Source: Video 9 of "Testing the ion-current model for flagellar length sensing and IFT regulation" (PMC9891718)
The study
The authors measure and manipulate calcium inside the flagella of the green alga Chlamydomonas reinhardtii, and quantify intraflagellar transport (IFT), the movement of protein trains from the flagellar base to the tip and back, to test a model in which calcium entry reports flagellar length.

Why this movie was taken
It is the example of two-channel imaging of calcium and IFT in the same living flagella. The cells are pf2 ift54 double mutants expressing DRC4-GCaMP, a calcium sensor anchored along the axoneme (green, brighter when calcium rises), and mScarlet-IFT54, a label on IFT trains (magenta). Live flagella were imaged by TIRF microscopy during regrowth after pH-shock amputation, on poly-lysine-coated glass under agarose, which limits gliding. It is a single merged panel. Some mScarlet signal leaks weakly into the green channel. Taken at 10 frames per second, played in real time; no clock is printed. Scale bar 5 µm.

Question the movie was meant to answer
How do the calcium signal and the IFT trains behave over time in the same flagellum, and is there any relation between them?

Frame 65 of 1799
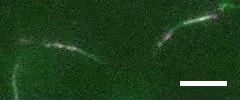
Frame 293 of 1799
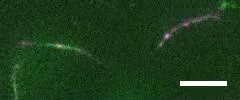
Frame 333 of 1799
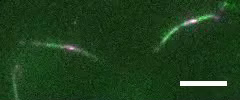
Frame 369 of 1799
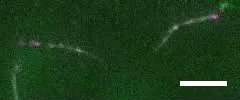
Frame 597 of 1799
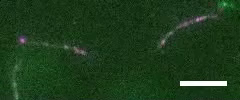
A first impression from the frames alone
IFT54 content of the left shaft seems to fall during calcium-active periods and rise during quiet ones, over tens of seconds. In the sampled frames the left shaft carries little IFT54 during the early 3 s pulsing (frames 103, 154, 257), more during the long quiet spell (411 to 1027), little again in the spiking episode (1129 to 1283), more in the next quiet spell (1386 to 1621), and little after the 164 s spike (1694). Earlier notes counted similar train traffic in both states, so the change may be in train size, or in how long material stays on the shaft, rather than in train number. This is the slow time scale on which a calcium readout of length would have to act, and comparing single trains with single spikes would miss it. Strong GCaMP can hide IFT54 in the merge, and release of stalled patches alone could produce the pattern.

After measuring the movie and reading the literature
Transport material stalls when flagellar calcium is quiet
In one of two flagella, transport protein piled up in stalled patches during calcium-quiet spells and was largely cleared around later calcium spikes; the paper already reports this, using the same flagellum.

In one of the two flagella measured, IFT54 content is higher in calcium-quiet spells than in spiking episodes. After correcting for colour leakage, the left shaft averages 136 during early pulsing, climbs to 256 late in the long quiet spell, returns to 134 in the second spiking episode, rises to 194 and falls to 137 after the 164 s spike. The still frames did not mislead the reader. But with so few episodes the correlation is not significant (p 0.12-0.21), and the right flagellum shows none.

What rises is stalled material. Trains keep crossing while bright horizontal bands thicken. Stationary signal goes from 78 to 196; moving signal is 65.0 near spikes and 63.7 in quiet. About half the excess sits in a patch about 1.4 µm wide. Single-train heights do not differ (ratio 0.91 left, 1.16 right), but this test would often miss even a 1.5-fold change. So the reader's refutation test, removing stationary patches, leaves no detectable relation, without proving that injection is constant.

Clearance is less regular than the kymograph suggests. On the left, 4 of 5 spikes that met marked accumulation were followed by a fall to less than half, representing about three separate accumulations; on the right, 0 of 4. Patch ends were not tied to spikes beyond chance in either flagellum, with a segmentation that merges neighbouring patches. The clearest case is 102.9 s, where a retrograde sweep runs to the base. Nor is accumulation automatic: content stays at its spiking level for some 15 s after spikes stop. Cause is not tested in this movie.

The paper carries the weight. Figure 7A is this flagellum. Over 29 bursts the authors report that trains pause and accumulate in the prolonged absence of calcium influx, that background falls and returning IFT rises after a burst, and that injection does not change. Four more flagella are shown in the supplement, and no correlation appears in the dual-channel data set (n = 116 for the length plot). Steady manipulation goes against a calcium brake on injection: less IFT with lowered calcium entry, more with added calcium. In gliding cells, retrograde trains pause and cluster, and calcium depletion reduces mid-shaft pauses. The three other movies opened lack a calcium channel.

The observation is real in 1 of 2 flagella, its proposed meaning for length sensing is not supported, and the stall explanation that the reader offered as an alternative is the published one. All that is left as new is a slow-average view, not significant here.

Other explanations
1. Calcium slowly lowers injection or train size (about 6%). For: higher net content in quiet spells of 1 of 2 flagella. Against: train height left 187 in quiet (n = 32) against 205 near spikes (n = 21), ratio 0.91 (0.67-1.30); right 232 (n = 20) against 200 (n = 30), 1.16 (0.81-1.65). The test is weak: power to see a 1.5-fold change is 0.64 left, 0.42 right; for 1.25-fold 0.24 and 0.23; the fitted train speed sat at the edge of its search range and the detector found about 0.4 trains/s, fewer than the paper's roughly 0.8. The paper finds no injection change (Fig. 7B,D), no correlation (Fig. 6F), and the opposite sign in steady manipulation: less KAP-GFP IFT in ppr2 and EGTA, more with CaCl2 (Fig. 4C).
2. Chance order of a few stalls unrelated to calcium in this flagellum (about 4%). For: p 0.12-0.21, patch ends at chance. Against: the paper's 29 bursts. The movie alone cannot exclude it.
3. Strong GCaMP hides IFT54 in the merge (about 1%). Against: green leaks into magenta and raises it; low content persists after correction and between spikes.
4. Bleaching, focus, drift (about 1%). Against: repeated rises and falls on the left not followed on the right. The tip moves relative to the fixed path, so tip values were not used.

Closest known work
PMC9891718 (source, opened): same phenomenon, flagellum and conclusion; it uses 5 s windows around bursts, not running averages over tens of seconds. Left as new: only that slow-average view, which is not significant here.
PMC3679542 (opened, passages read): retrograde trains pause and can cluster on adhered flagella; lower external calcium reduced mid-shaft pauses. Differs: no calcium imaging in the passages read, and steady depletion goes the opposite way.
Collingridge 2013 and Fort 2021: cited by the source for restart of paused retrograde trains; not found by search, not opened.
PMC5451262 (opening only, not opened): returning IFT-B partly reused in anterograde trains.

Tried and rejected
Running correlations at 5, 10, 15, 30 s: none significant for total, static, moving or anterograde signal in either flagellum. Left tip (-0.76, p 0.043 at 15 s) is one of many tests, confounded by tip movement, opposite in sign on the right. Right retrograde signal against calcium: 0.68, p 0.002 at 30 s, in line with Fig. 7C but uncorrected for many tests; left 0.52, p 0.24. Left mean static drop of -88.7 (p 0.0125) rests on two qualifying spikes, mainly 102.9 s. Patch-end timing: no excess over chance. Single-train heights: no difference, low power. One script failed on a name clash and was rerun. KAP-GFP movies have no calcium channel and, by established knowledge, kinesin leaves trains at the tip, so they cannot test retrograde stalls.

